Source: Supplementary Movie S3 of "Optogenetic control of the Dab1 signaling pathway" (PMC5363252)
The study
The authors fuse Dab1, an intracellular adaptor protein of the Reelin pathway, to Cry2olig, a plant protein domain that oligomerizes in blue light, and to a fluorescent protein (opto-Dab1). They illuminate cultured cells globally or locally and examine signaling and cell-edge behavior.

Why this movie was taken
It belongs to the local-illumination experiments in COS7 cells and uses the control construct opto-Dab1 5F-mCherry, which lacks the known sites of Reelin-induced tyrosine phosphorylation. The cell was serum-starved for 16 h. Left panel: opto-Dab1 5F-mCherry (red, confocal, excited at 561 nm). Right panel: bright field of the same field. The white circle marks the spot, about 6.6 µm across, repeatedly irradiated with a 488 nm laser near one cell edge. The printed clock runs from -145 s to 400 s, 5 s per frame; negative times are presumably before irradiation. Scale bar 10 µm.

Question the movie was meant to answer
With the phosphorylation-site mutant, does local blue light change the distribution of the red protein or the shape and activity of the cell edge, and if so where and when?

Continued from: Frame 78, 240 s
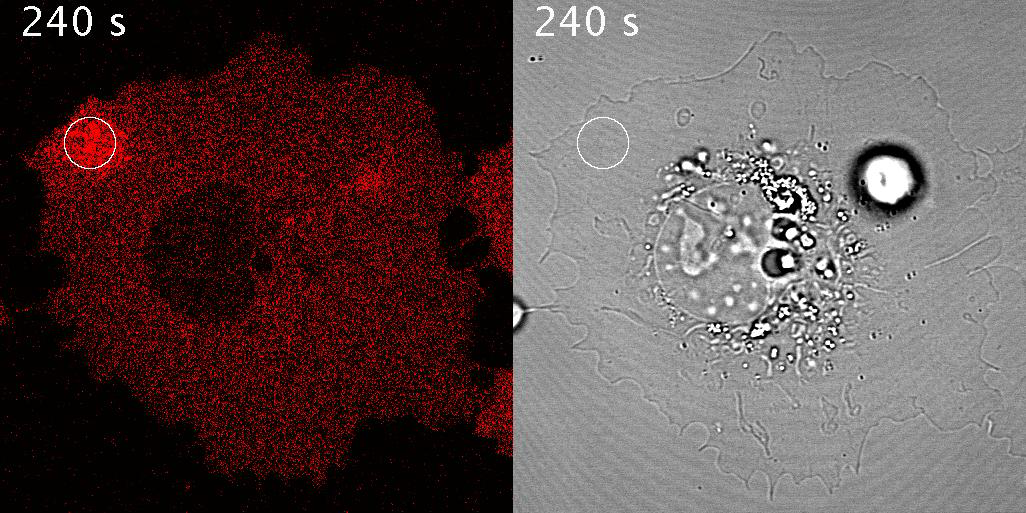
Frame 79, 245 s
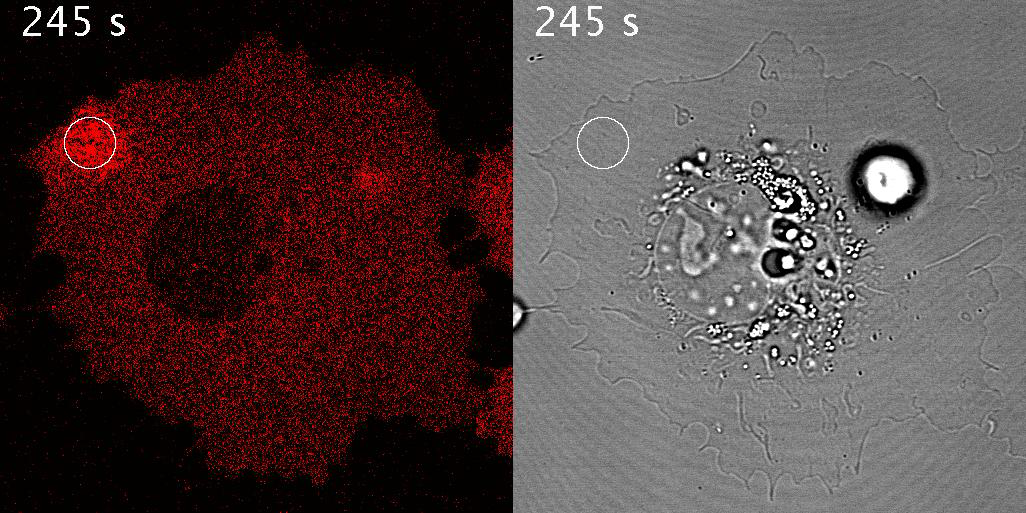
The irradiated lamella keeps its dense, mottled pool of opto-Dab1 5F without a measurable gain over these 5 s, and the margin beside it keeps its corner, steps and concave arc without a ruffle.

The clearest change is in an organelle above the nucleus. It is the probable mitochondrion that was a rod before irradiation and has since rounded into a ring; at 245 s the ring looks triangular, with a pointed tip reaching about 0.7 µm beyond its earlier outline. A shorter tip showed at the same corner at 235 s and was gone at 240 s, when the outline had a different contrast. The tip may therefore be a thin extension passing in and out of focus, although a brief pull by a motor is possible. A small granule left of the nucleus also moves about 0.5 µm, while another nearby hardly moves.

The ring lies roughly 10 µm from the irradiated spot, and similar remodelling preceded irradiation, so this is not evidence of Dab1 signalling.

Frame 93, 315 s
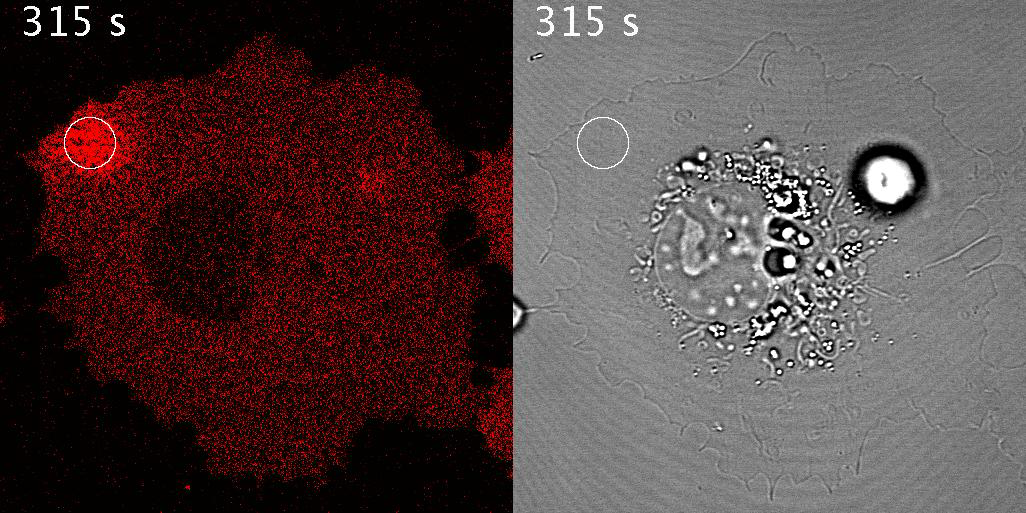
Opto-Dab1 5F continues its net build-up in the irradiated lamella, more slowly than in the first two minutes, as expected when escape rises toward capture. By 315 s the mCherry signal in the spot is more than four times its pre-irradiation level relative to distant cytoplasm; some of the spot is clipped in the display, so this is a lower limit. Its skirt is denser toward the margin, left corner and cell interior and now reaches about 9 µm from the spot's centre, probably because oligomers or light-activated molecules leak outward, although scattered blue light could contribute. The mottled pattern inside the spot largely keeps its layout, so much of the pool remains nearly immobile. Distant cytoplasm has dimmed by about a tenth since irradiation began, but the unirradiated neighbouring cell has dimmed at least as much, so bleaching or focus can explain this without depletion.

The small lobe above the spot has returned to within about 0.1 µm of its pre-irradiation line in bright field, and the margin shows no ruffle or wider advance. More than five minutes of local clustering without the known tyrosines therefore has produced no lasting protrusion.

Threads and rings around the nucleus emerge by 315 s as lamellar threads fade, mostly a focus shift, perhaps with some ongoing transport.

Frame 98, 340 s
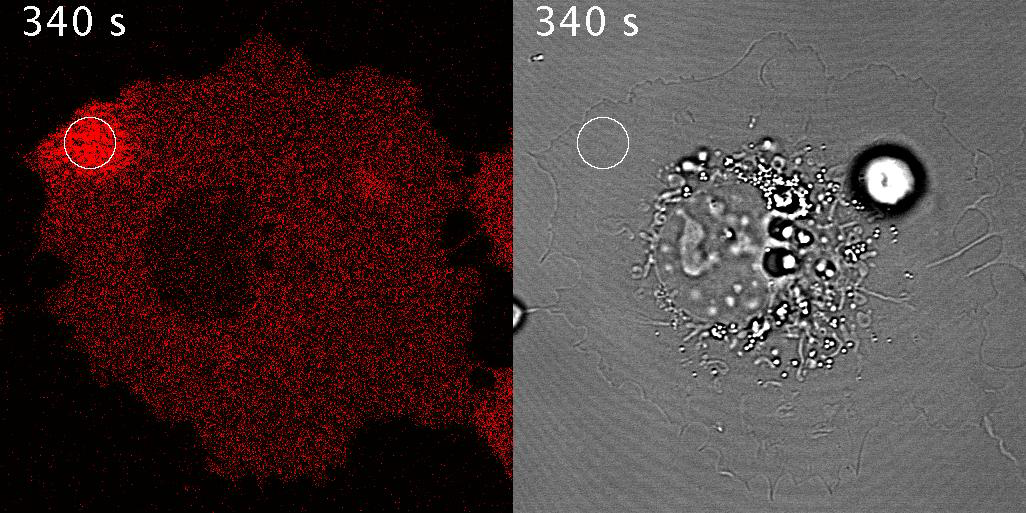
The irradiated lamella still holds its light-captured pool of opto-Dab1 5F, with no measurable further gain from 315 to 340 s. Small dips in the spot around 325–330 s coincide with focus moving to the lamella, so they do not show loss of protein. The skirt toward the corner and cell interior persists, as expected if oligomers or activated molecules seep out of the spot, though scattered blue light would look similar. The mottled pattern stays in register, consistent with clusters that hardly move.

The edge stays quiet. The tiny mCherry peak above the spot at 315 s is blunter by 340 s, and the bright-field line there lies back at its pre-irradiation position, with no ruffle or renewed advance.

Lamellar threads sharpen around 325–330 s and fade again as the patch near the refractile body brightens and weakens with them, so focus explains both. Granules beside the nucleus keep rearranging, probably through continuing motor-driven transport.

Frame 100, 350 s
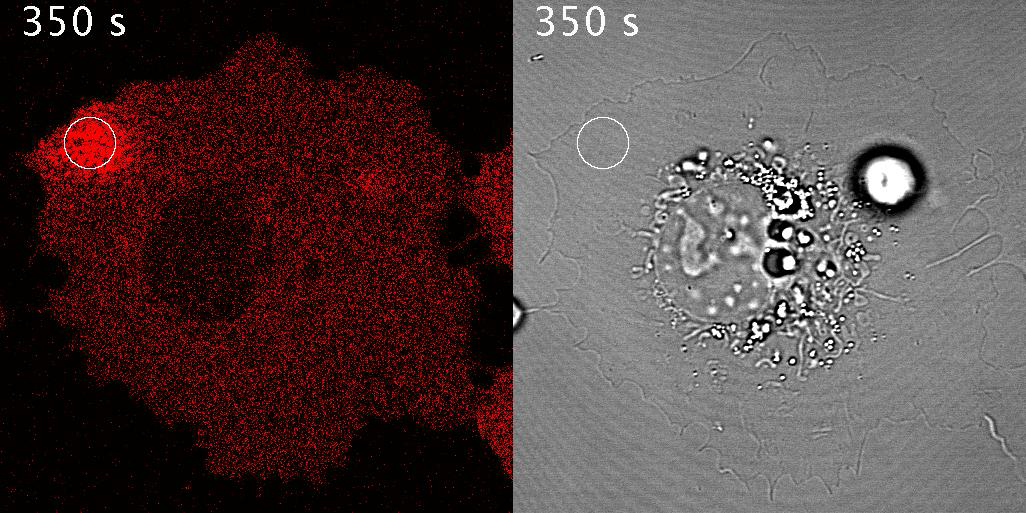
The irradiated lamella still keeps its pool of opto-Dab1 5F without moving its edge. The mCherry signal fills the spot and its skirt slightly more solidly at 350 s, but neighbouring frames differ by about as much, so this is at most a small gain. The fine mottling in the spot keeps its layout. Continued capture into nearly immobile clusters, with some leakage outward, remains the simplest reading.

The bright-field margin gives a clearer test: the steps and corner beside the spot and the long concave arc below it stay in place, the lobe above the spot lies at its pre-irradiation line, and there is no ruffle, advance or retraction.

The long thread below and left of the nucleus fades and a small dark dot appears within the nuclear outline by 345 s, so a slight focus change is likelier than transport. Small organelles along the nuclear border also shift slightly, as they did before irradiation.

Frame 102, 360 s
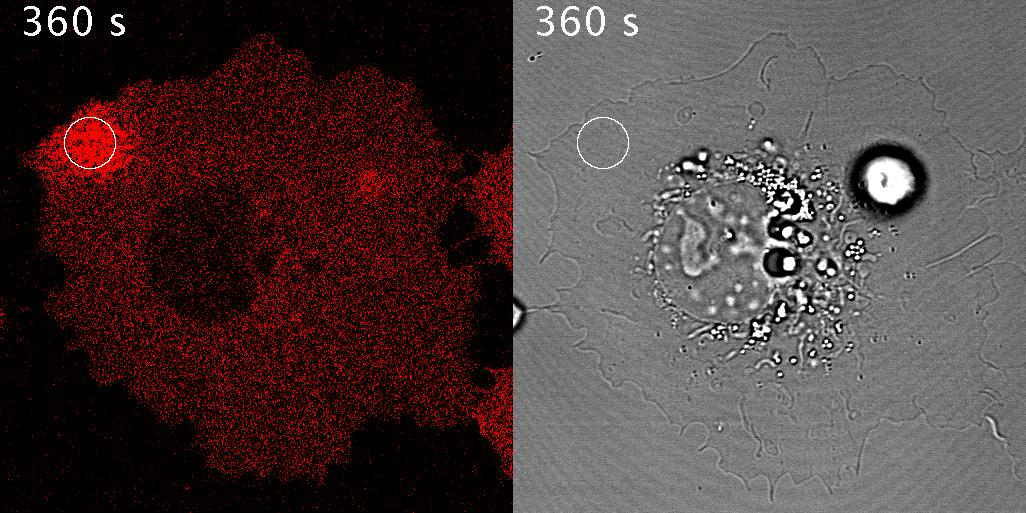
The irradiated lamella keeps its captured pool of opto-Dab1 5F and its quiet edge for another 10 s. The mCherry signal stays dense and finely mottled in the spot, with its diffuse skirt and no gain beyond frame-to-frame noise. Its outline looks crisper, with a small peak above the spot and a sharper corner, but the bright-field margin keeps the same steps, corner and concave arc. With no matching ruffle or advance this time, this is not evidence of protrusion.

Focus probably moves toward the thin lamella: rings above the nucleus and an oval organelle to its left, perhaps a looped mitochondrion, become clearer almost in place between 350 and 360 s. The mCherry patch near the refractile body brightens and the nuclear border sharpens over the same interval. Loops at the nucleus's upper left also give way to straighter rods, which could be bending or tilting through focus and resembles the remodelling seen before irradiation.

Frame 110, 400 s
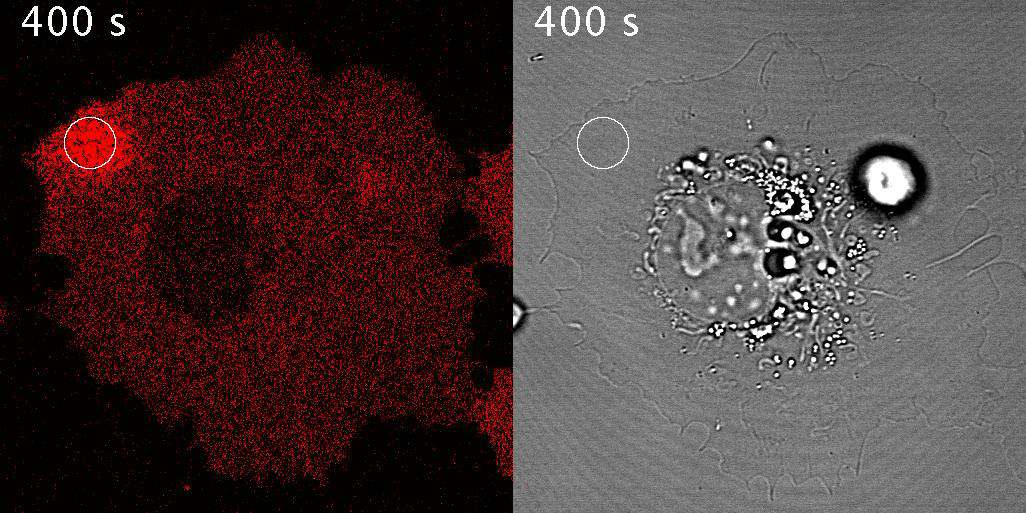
The irradiated lamella ends the recording with opto-Dab1 5F still concentrated and its edge still quiet. The mCherry signal in the spot gains slightly by 400 s and is now nearly five times its pre-irradiation level relative to distant cytoplasm, a lower limit because part of the spot is clipped. The skirt still grades into the corner and cell interior. Submicron patches in the spot hold their places, and some have done so for minutes, consistent with trapping in nearly immobile clusters plus leakage. The small peak above the spot at 360 s has flattened, and the bright-field margin is fainter but keeps its corner and arcs, with no ruffle, advance or retraction.

Threads, probably mitochondria, emerge below and right of the nucleus while lamellar rings fade, indicating mainly a focus shift toward the thicker cell centre.

In this cell, then, light concentrates Dab1 locally from about 15 s without its known phosphorylation sites, but over nearly 400 s neither that nor the irradiation produces ruffling or lasting protrusion; one small lobe advanced about 0.6 µm and came back. This fits a need for phosphotyrosine signalling downstream of clustering, although proving it requires comparison with phosphorylatable opto-Dab1.

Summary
Reelin signalling normally clusters Dab1, and Src-family kinases phosphorylate its tyrosines, which then recruit partners that can act on actin. Here Cry2olig replaces the clustering step with blue light, and 5F removes the known phosphorylation sites.

From –145 s to irradiation, opto-Dab1 5F stayed dispersed in the cytoplasm, largely out of the nucleus, apart from one faint persistent punctum, while the cell held a balanced margin and its organelles kept moving. Once blue light reached the lamella, the fusion protein rose above baseline by 15–20 s, reached about 1.5 times its starting level at 30 s, 2.3 times at 80 s and 3.7 times at 210 s, and was still creeping up at nearly five times at 400 s. The rise slowed smoothly, as expected when escape approaches capture. A weaker skirt spread into the adjacent corner and cell interior. From about 85–130 s the pool became finely mottled, and the submicron patches then held their places, so oligomers probably grow into nearly immobile clusters that trap arriving molecules while some leak outward. The edge kept its corner and arcs without ruffling, and mitochondria-like organelles continued the remodelling seen before irradiation.

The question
Local blue light redistributes the mutant protein but causes no ruffling or lasting change in the edge. The movie answers the first part clearly: –145 s shows dispersed protein, 20 s the faint start, 30 s a definite rise, 140 s a local patch, and 315 and 400 s a dense pool in the spot with its skirt.

It answers the edge part well for this cell, with one qualification. A small lobe just above the spot advanced about 0.6 µm by 210 s, in bright field as well as mCherry, and returned to its starting line by about 270–340 s while the protein pool kept growing. It had crept about 0.2 µm before irradiation, so this may be ordinary turnover. In the companion movie of phosphorylatable opto-Dab1 (S1), a roughly fourfold local enrichment came with bright ruffles by 80–100 s and more than 100 µm² of new cell area, against about 5 µm² here. One cell of each supports, but does not prove, that phosphotyrosines are needed for the edge response.

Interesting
1. The enriched pool is both mottled and leaky. Patches inside the spot stay in register for 50 s or more, whereas the skirt reaches about 9 µm from its centre. Anchored clusters, perhaps held at membrane by the PTB domain, may coexist with mobile oligomers, or blue light may scatter. Confidence in the stationary pattern is high; its cause is uncertain. Photobleaching recovery, TIRF imaging and a PTB mutant would separate these.

2. The distant cytoplasm fell by about 13% during irradiation, but the unirradiated neighbouring cell fell about as much. Bleaching or focus therefore explains the fall without any drain into the spot, though a small drain cannot be excluded. Ratioing against an inert, spectrally separate cytosolic marker, with an isolated unirradiated cell as control, would test it.

3. A probable mitochondrion about 10 µm from the spot was a rod of about 4.5 µm at 0 s, a 3 µm oval at 5 s, and a ring for most of the rest of the movie. The first step spans what looks like an unrecorded pause of roughly 50 s, so its timing is unknown, and the tip on the ring at 235 and 245 s came and went. Confidence in the rounding is moderate, and a link to light is unproven. A mitochondrial dye, z-stacks and an unirradiated control would test it.

